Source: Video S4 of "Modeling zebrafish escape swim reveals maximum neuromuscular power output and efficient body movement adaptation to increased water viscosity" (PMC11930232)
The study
The authors film escape swims of 5 days post-fertilisation, pre-feeding wild-type zebrafish in water and in more viscous fluids, usually triggered by an electric field pulse. They feed the filmed body movements into fluid-dynamics simulations of a 3D model fish to estimate power and energy use.

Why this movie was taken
It is a supporting recording in which the escape is triggered by touch on the upper aspect of the head instead of by an electric pulse. With touch, the escape direction can be anticipated, so the body and pectoral fins can be filmed at high resolution. It was used to check assumptions of the 3D model and to compare with electrically triggered swims. One free-swimming larva is seen in a single greyscale view; there is no fluorescent marker. The file opens with a title card. Acquired at 2,000 frames per second; playback is not real time as far as known. No clock or scale bar is known; live 5-day fish average about 4.1 mm in total length.

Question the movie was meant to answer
How do the body, tail and pectoral fins move before and after a touch to the head, and does the fish tilt or roll out of the horizontal plane?

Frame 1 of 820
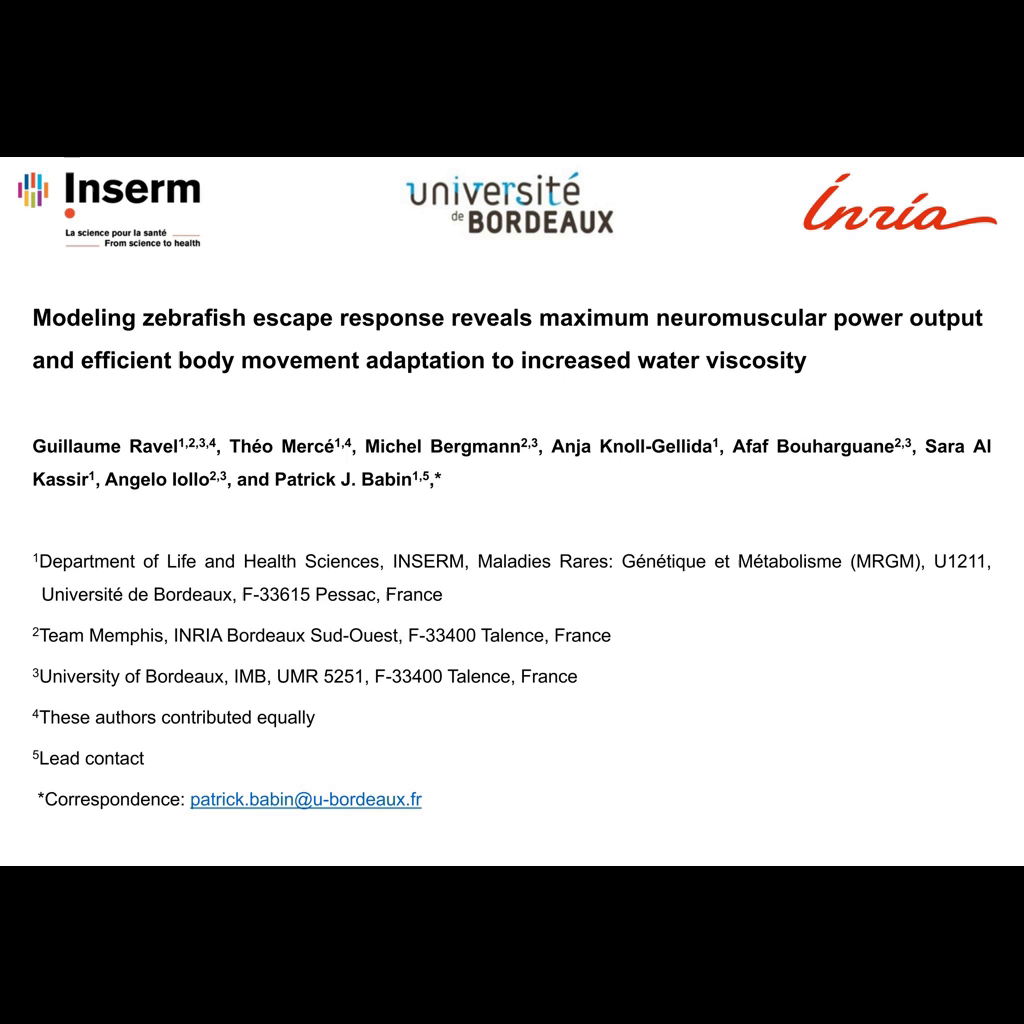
The system is a 5-day-old zebrafish larva, about 4 mm long, whose escape couples a fast sensory-motor circuit to an undulating body. In larval zebrafish generally, touch on the head excites trigeminal sensory neurons, which drive the Mauthner cell and its hindbrain homologues. Their axons cross the midline and fire motor neurons down the opposite side of the trunk, while commissural inhibition silences the other side. Fast axial muscle then bends the body into a C within milliseconds, and spinal circuits alternate left and right contractions to send waves tailward, pushing water back through the tail and median fin fold. The pectoral fins usually fold against the body during fast swimming. The yolk remnant fuels this pre-feeding fish, and the inflating swim bladder and vestibular reflexes help keep it upright.

Touch replaces the electric pulse here, so activation must begin at skin sensory endings, whereas a field may excite neurons more directly. The test is how body, tail and fins move, and whether the fish rolls or pitches, since out-of-plane motion would weaken a model built on planar bending.

The larva's state is still unknown: only the title card is showing, so neither resting posture nor fin position can be judged yet.

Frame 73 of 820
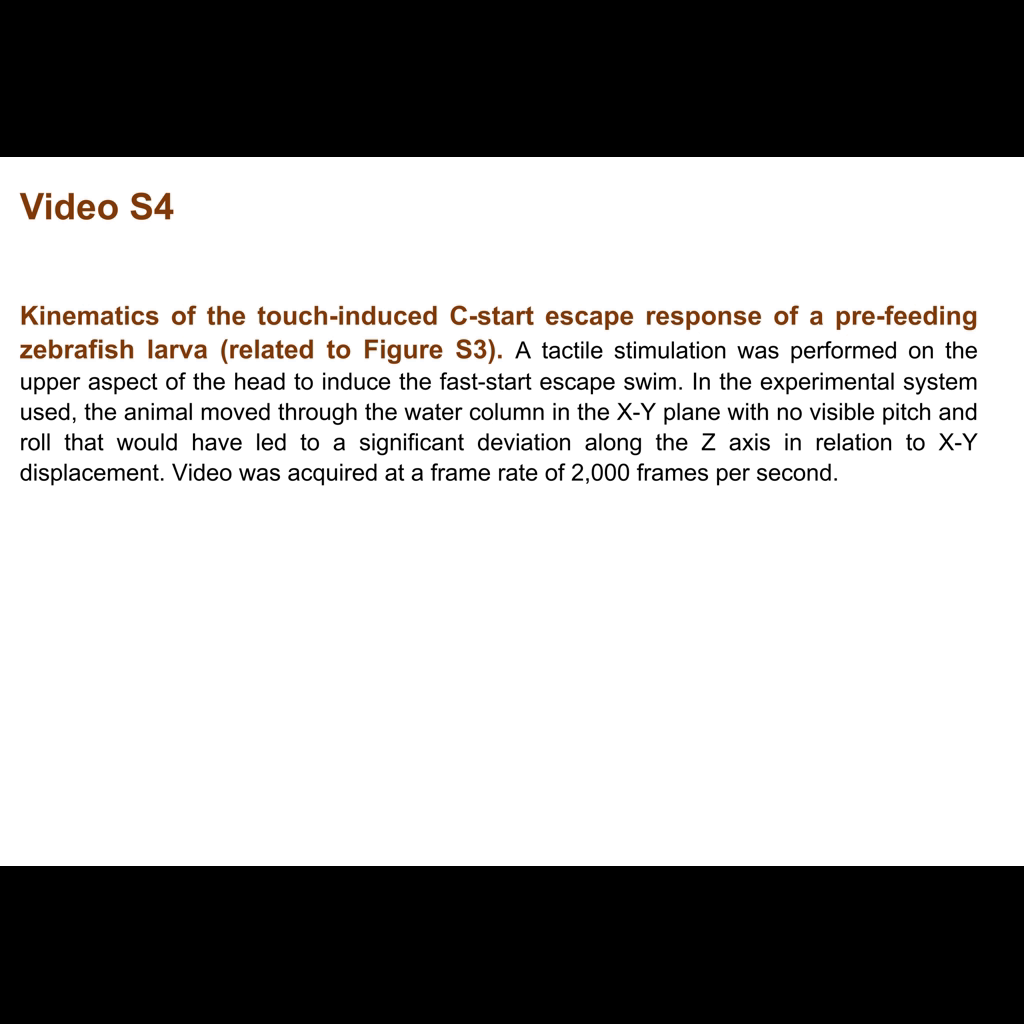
The larva has still not appeared, so nothing about its nervous system, muscle or fins can be read yet; a caption has replaced the title card. The caption names the behaviour a touch-induced C-start and states that the animal moved in the horizontal plane with no visible pitch and roll that would have led to a significant vertical deviation. That is the authors' conclusion, and it is narrower than saying that no part of the body ever tilts. It can be tested against the fish itself: a rolling larva should show its eyes, pectoral fins and trunk pigment rows unequally, and a pitching one should look foreshortened or drift out of focus, though a single view can miss small tilts.

The 2,000 frames per second rate matters biologically. Each recorded frame spans 0.5 ms, and larval zebrafish generally complete the first C-bend in roughly 10 ms, so about twenty samples could cover that one contraction if every acquired frame is kept in playback. This would be fine enough to order head turn, tail bend and fin folding.

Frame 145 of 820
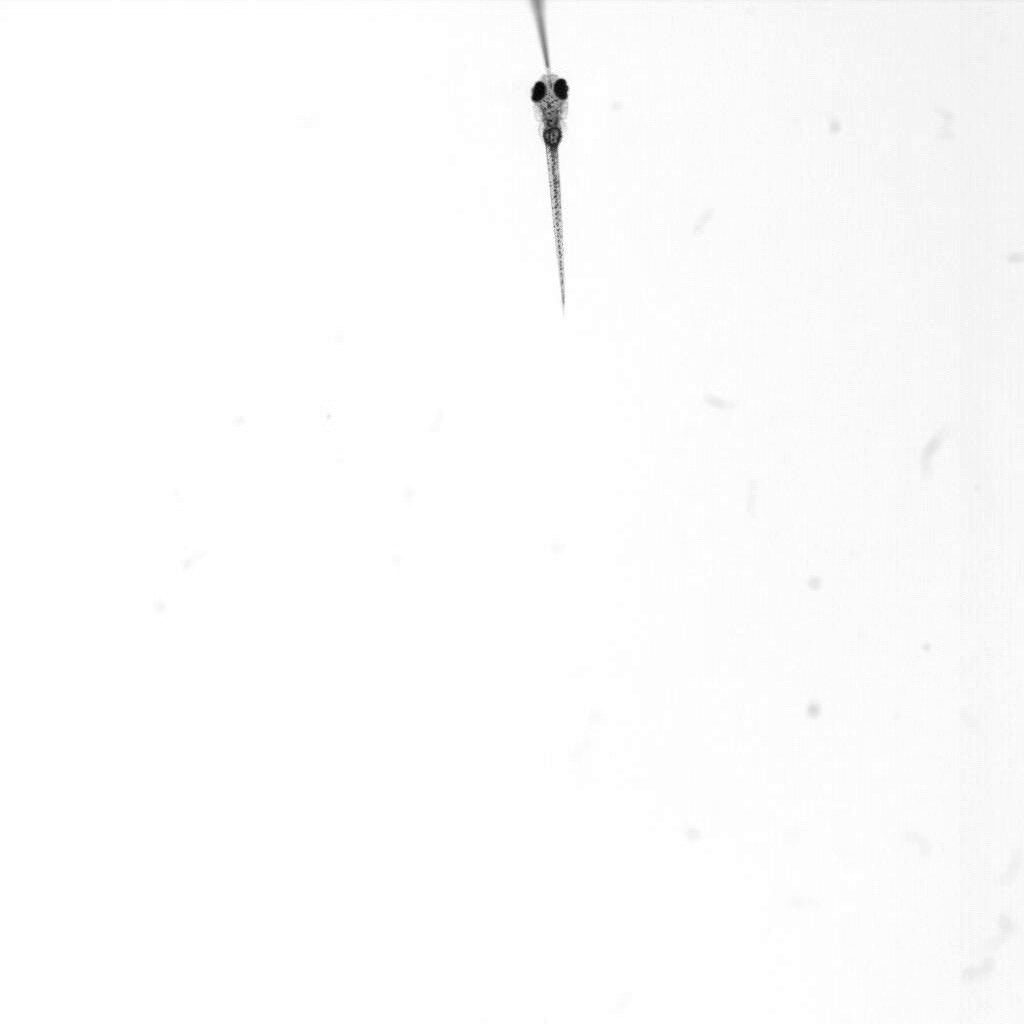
The larva is now visible at rest, with no sign yet that the escape circuit has fired. Its trunk and tail lie almost straight behind the head, so neither side's axial muscle is producing a visible bend. A fine probe reaches the front of the head near the midline, where trigeminal endings innervate the skin. The view cannot show whether it is already pressing: this is either the moment before contact or the short delay before muscle shortens. A touch so near the midline could excite both sides, so a small left-right bias in sensory input or Mauthner-cell excitability would probably decide the turn.

Both pigmented eyes show almost equally and the dark swim bladder sits centrally behind the head, which argues against a marked starting roll. The length in view gives no obvious hint of steep pitch. The pectoral fins are faint and appear to lie close to the flanks, giving a tentative baseline for later fin movement.

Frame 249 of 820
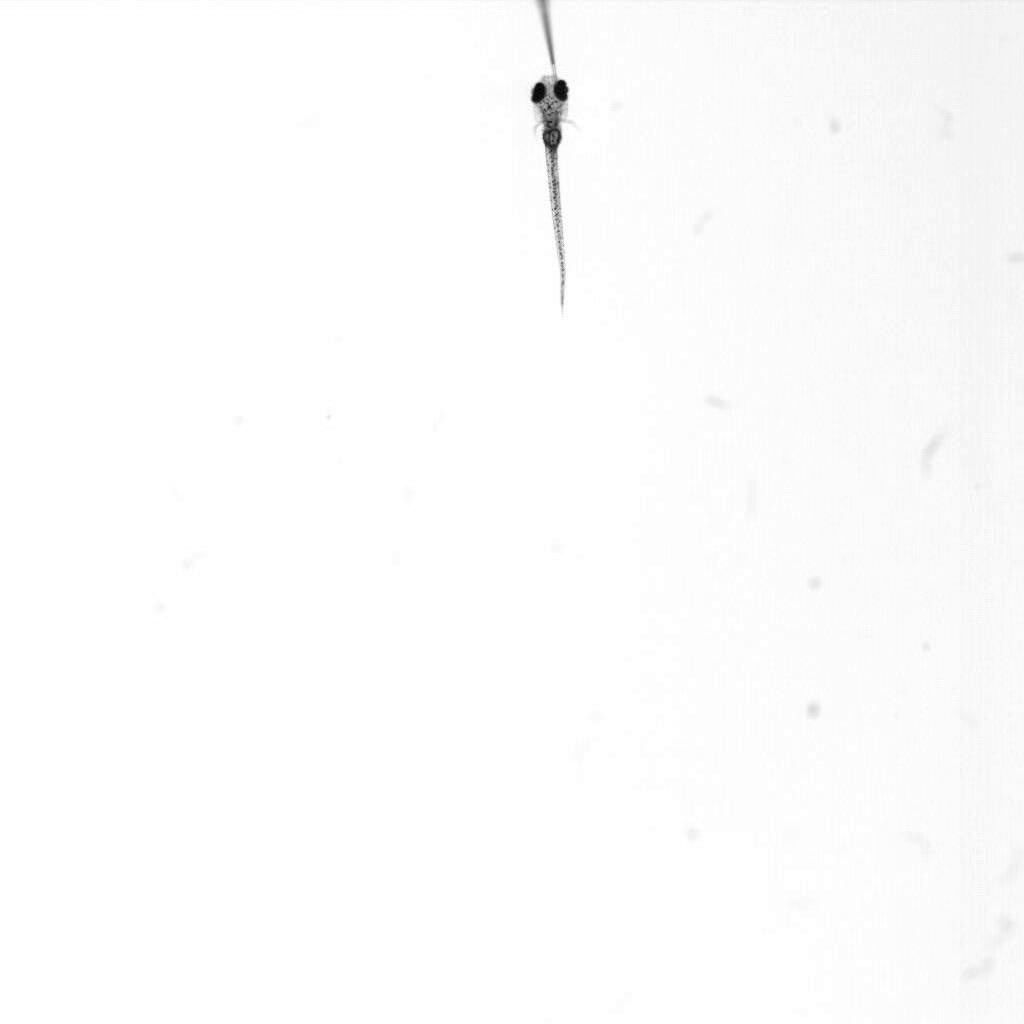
The larva's motor system has now become active, but weakly, and this is not yet a C-start. It stayed still for most of the interval. Then the pectoral fin on the side toward which the probe had shifted swung out widely, while the other fin lifted only slightly, and a few milliseconds later the end of the tail bent slightly to the opposite side. Fin abductor muscles and a few caudal axial segments are probably contracting. A fin opening against a tail bend to the other side is the pairing described for slow swimming in zebrafish larvae (PMC3281131). The head has not turned and the anterior trunk is straight, whereas a Mauthner-driven C-bend would be expected to recruit much of one side of the trunk almost at once. This may be a small postural or slow-swim movement, or the first stage of the touch response; water pushed by the probe cannot be excluded.

The long quiet period makes my earlier "short delay before muscle shortens" unlikely: effective touch probably had not yet occurred. The eyes remain balanced, with no obvious roll.

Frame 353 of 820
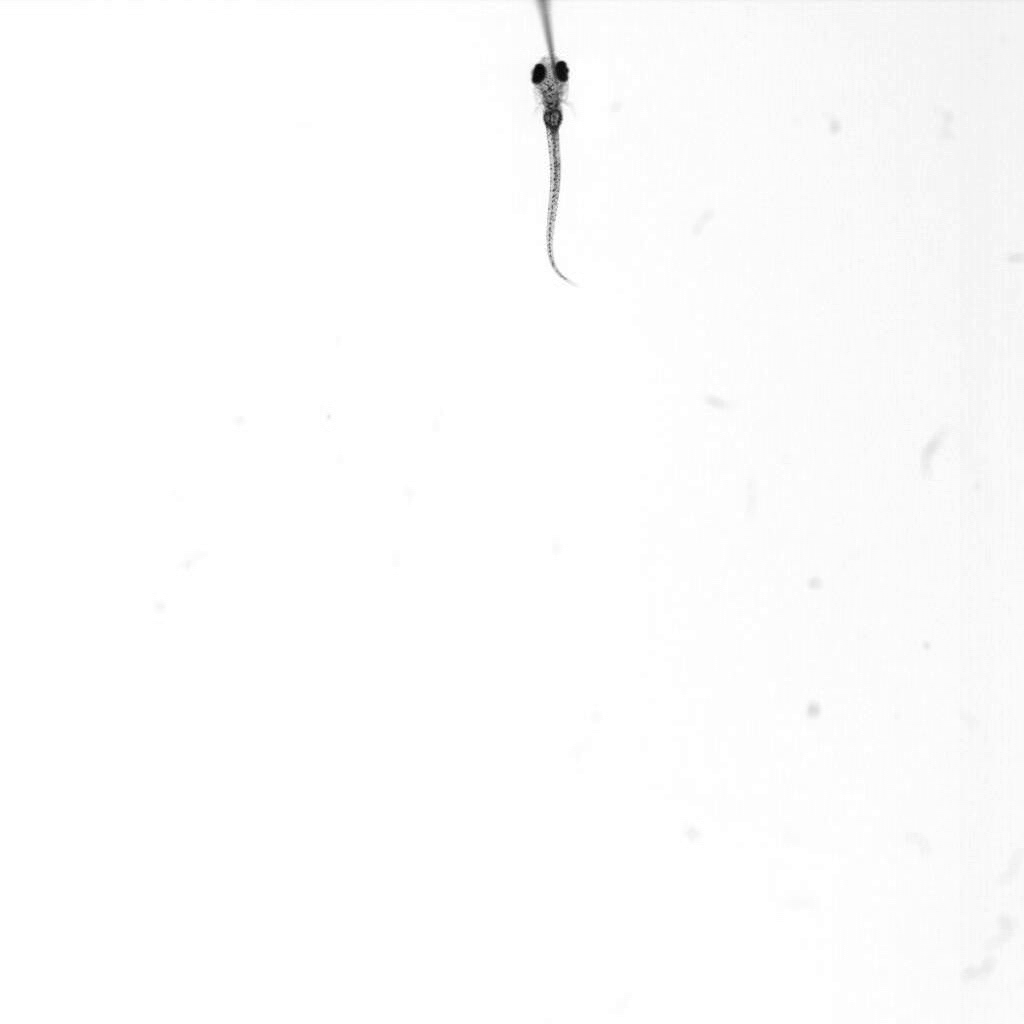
The larva is swimming slowly forward, which settles the earlier ambiguity: the fin and tail movement was the start of a routine swim bout, not the first stage of an escape. Its tail now bends to alternate sides, with curvature concentrated caudally while the head holds its heading. Larval slow swims generally look like this, driven by spinal circuits that recruit slower motor neurons in left-right alternation, without the massive one-sided drive of a Mauthner C-bend.

The tail tip swings to one side, across and back in about 63 frames. The fish's motion advances in alternating steps of 2:3, as if playback keeps four of every five acquired frames, or about 0.625 ms per frame; the beat then lasts roughly 39 ms (near 25 Hz), a slow-swim pace. The pectoral fins open in turn, each as the tail swings to the other side, the alternation known from slow swimming in other larvae (PMC3281131).

The thrust carries the larva only about a tenth of its body length, toward the probe, whose tip now overlaps the head between the eyes. Touch is therefore imminent or just made, but no escape bend follows yet. The eyes still appear balanced, so there is no obvious roll.

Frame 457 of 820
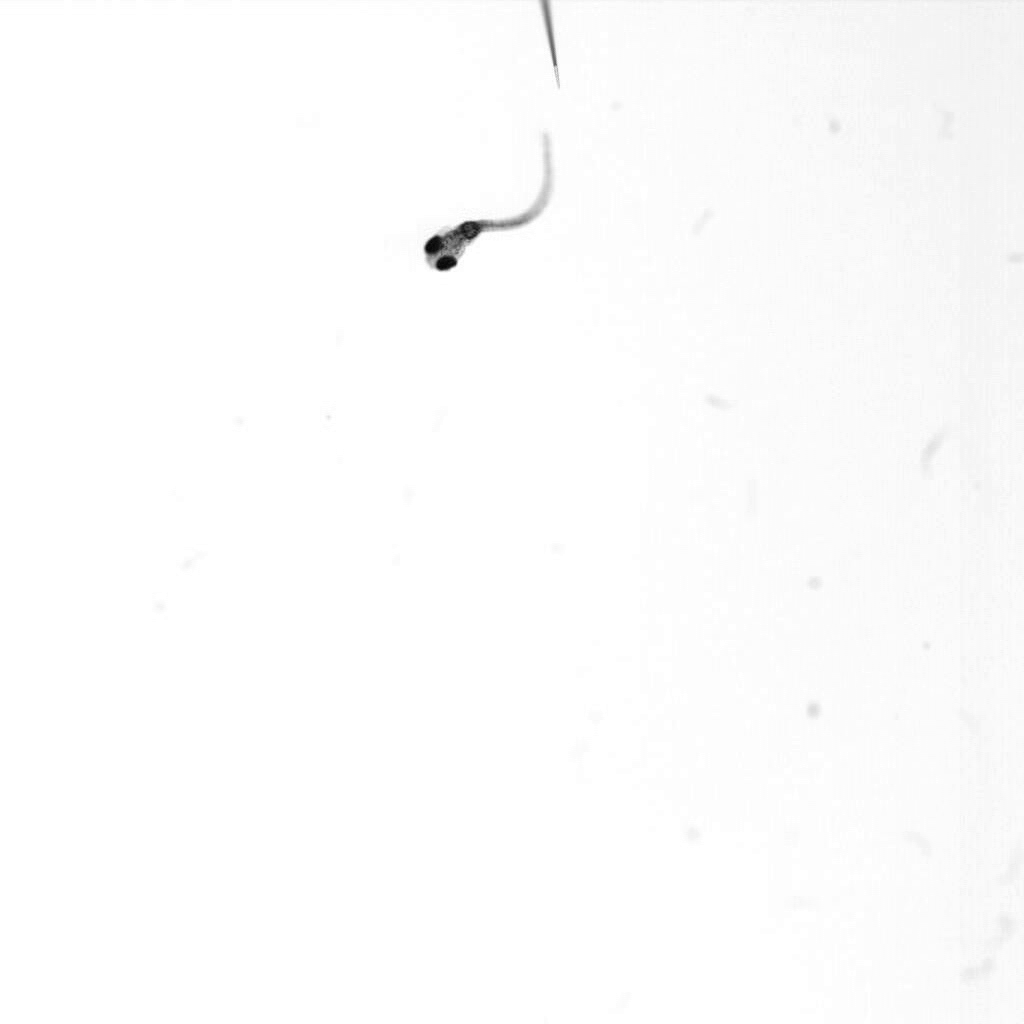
The larva has launched its escape: strong one-sided trunk contraction swept the head through about 220°, almost onto its own tail, and the opposite side then took over. Slow tail beats were fading and both pectoral fins trailed half open until the probe lay over one eye; the head then turned away from that side. It yawed about 40° while the tail tip had barely moved, and reached full turn in about 12 ms at 0.625 ms per frame. This fits Mauthner-type drive, though the circuit itself is unseen.

The fins vanished against the flanks within about 2 ms, during the first 60° or so of the turn.

In the next 10 ms the counter-bend swung the head back about 135° and helped carry the larva clear of the probe. By the end the head is reversing again.

The escape is not purely planar. The single midline pigment row split into two and the trunk looked broader from just before the turn through most of the C-bend, and again in the counter-bend, while the eyes stayed nearly level: the trunk probably rolled relative to the head, through muscle or the probe's push. Late in the counter-bend the tail blurs even while moving slowly and the body looks about a sixth shorter, so the tail probably tipped out of the focal plane.

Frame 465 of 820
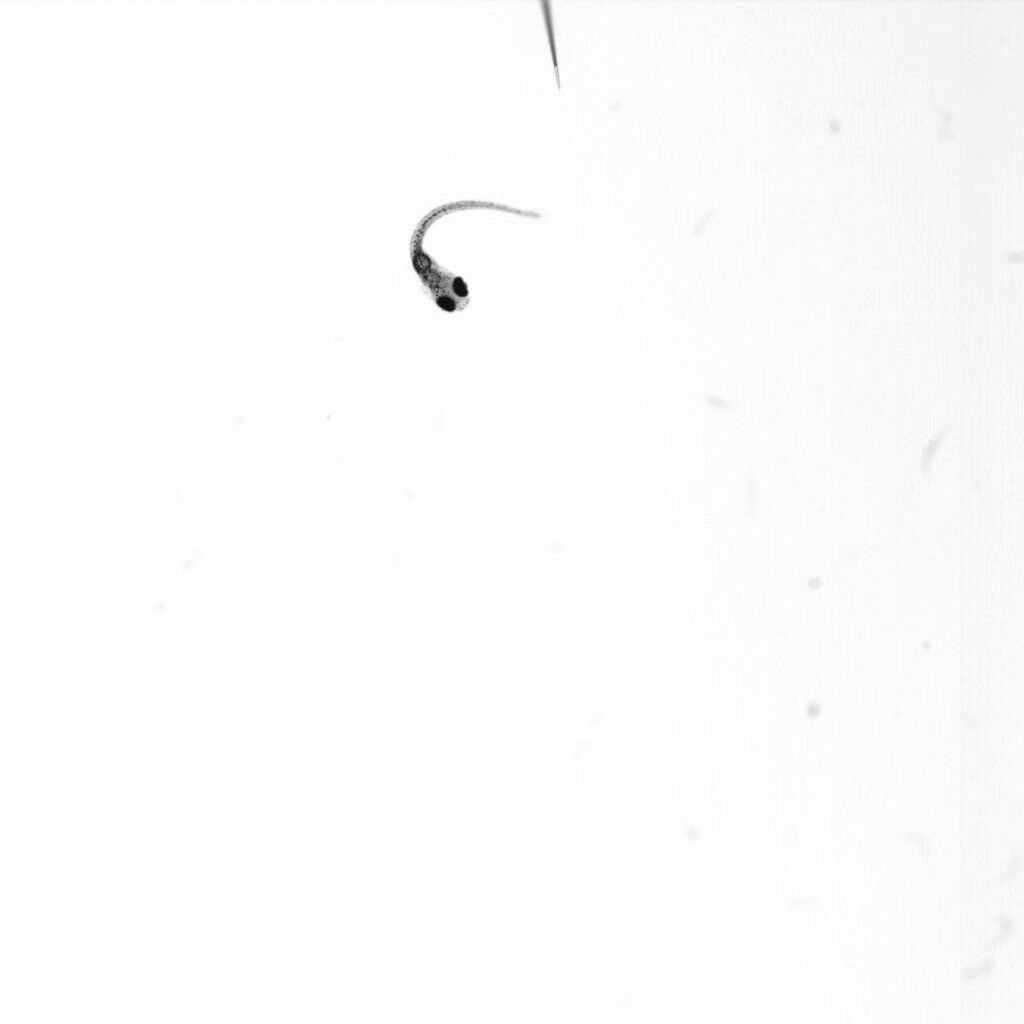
The larva has begun its next stroke, and the side that made the first C-bend is contracting again. The counter-bend moved down the tail and off its end while a new, opposite bend formed just behind the swim bladder, briefly making the body S-shaped. The new bend then spread to curve most of the trunk. This is a tailward-travelling wave, probably timed by spinal left-right inhibition and head-to-tail delays; a second Mauthner spike is not needed to explain it.

The head yawed about 105° in roughly 5 ms, at 0.625 ms per frame, and is still turning. This is a second large reorientation, probably partly recoil from the tail's sweep. The swim bladder shifted about 0.3 body lengths, farther from the probe.

No pectoral fin clearly projects, the eyes stay balanced and the trunk pigment has merged back into one midline row, so there is no obvious roll now. The tail starts blurred and regains sharp pigment although it moves just as fast, and the body in view lengthens again. This favours a tail returning to the focal plane over simple motion blur: the counter-bend probably tilted it briefly.

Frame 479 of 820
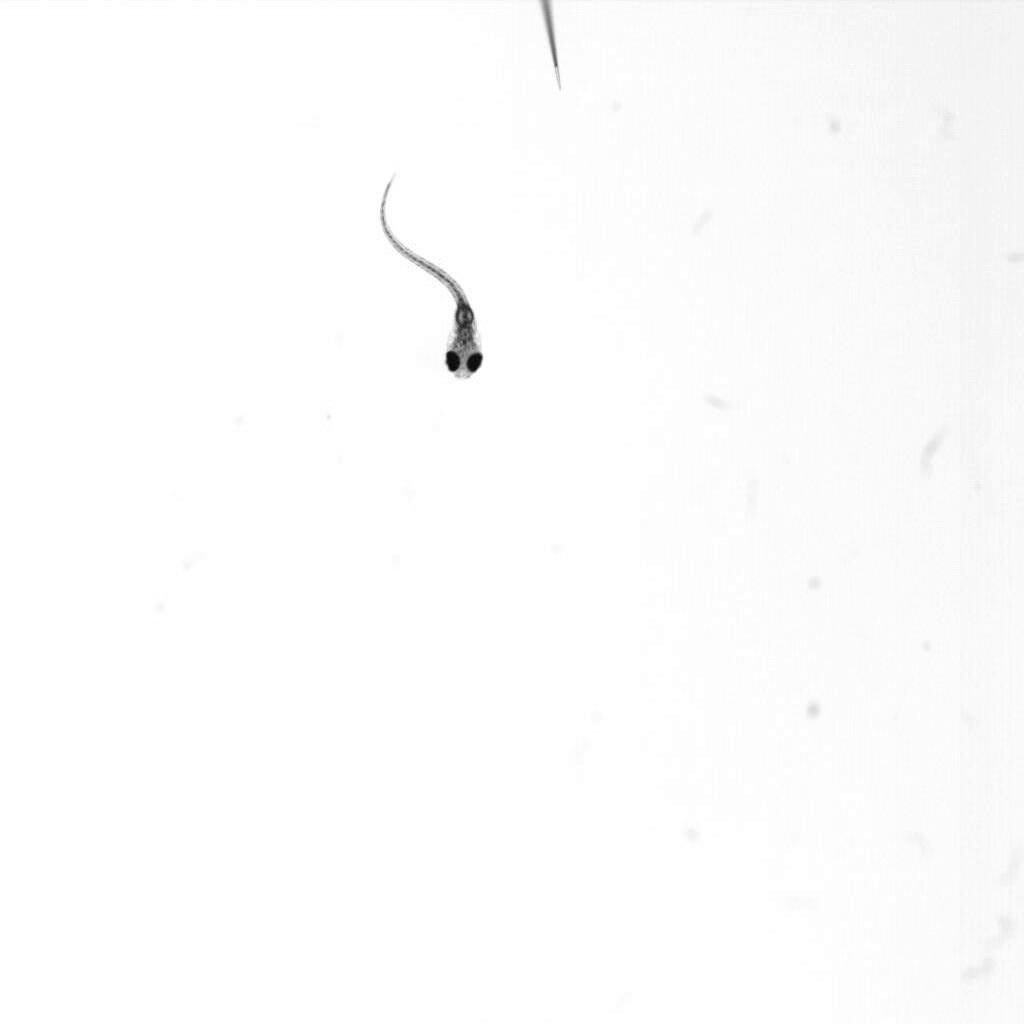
The larva is now turning its bent trunk into forward thrust, as drive passes back to the side that made the counter-bend. The head first yawed about 25° further into the bend while the tail moved little, which completes a swing of about 165°, as large as the counter-bend and more. The C-shaped bend then ran tailward and the tail end swept across by roughly 0.4 body lengths in about 4 ms, at 0.625 ms per frame. The head swung back about 80°, probably partly as recoil, and an opposite bend formed just behind the swim bladder.

This S-shape repeats the rostrocaudal sequence, as expected if spinal circuits sustain alternation after the start. The swim bladder moved about twice as fast during the tail sweep as before it, which suggests that the sweep supplies much of the thrust, although body rotation contributes.

Both eyes remain evenly exposed, the trunk pigment stays in one midline row and the pectoral fins seem to stay folded along the flanks, so no marked roll is visible.

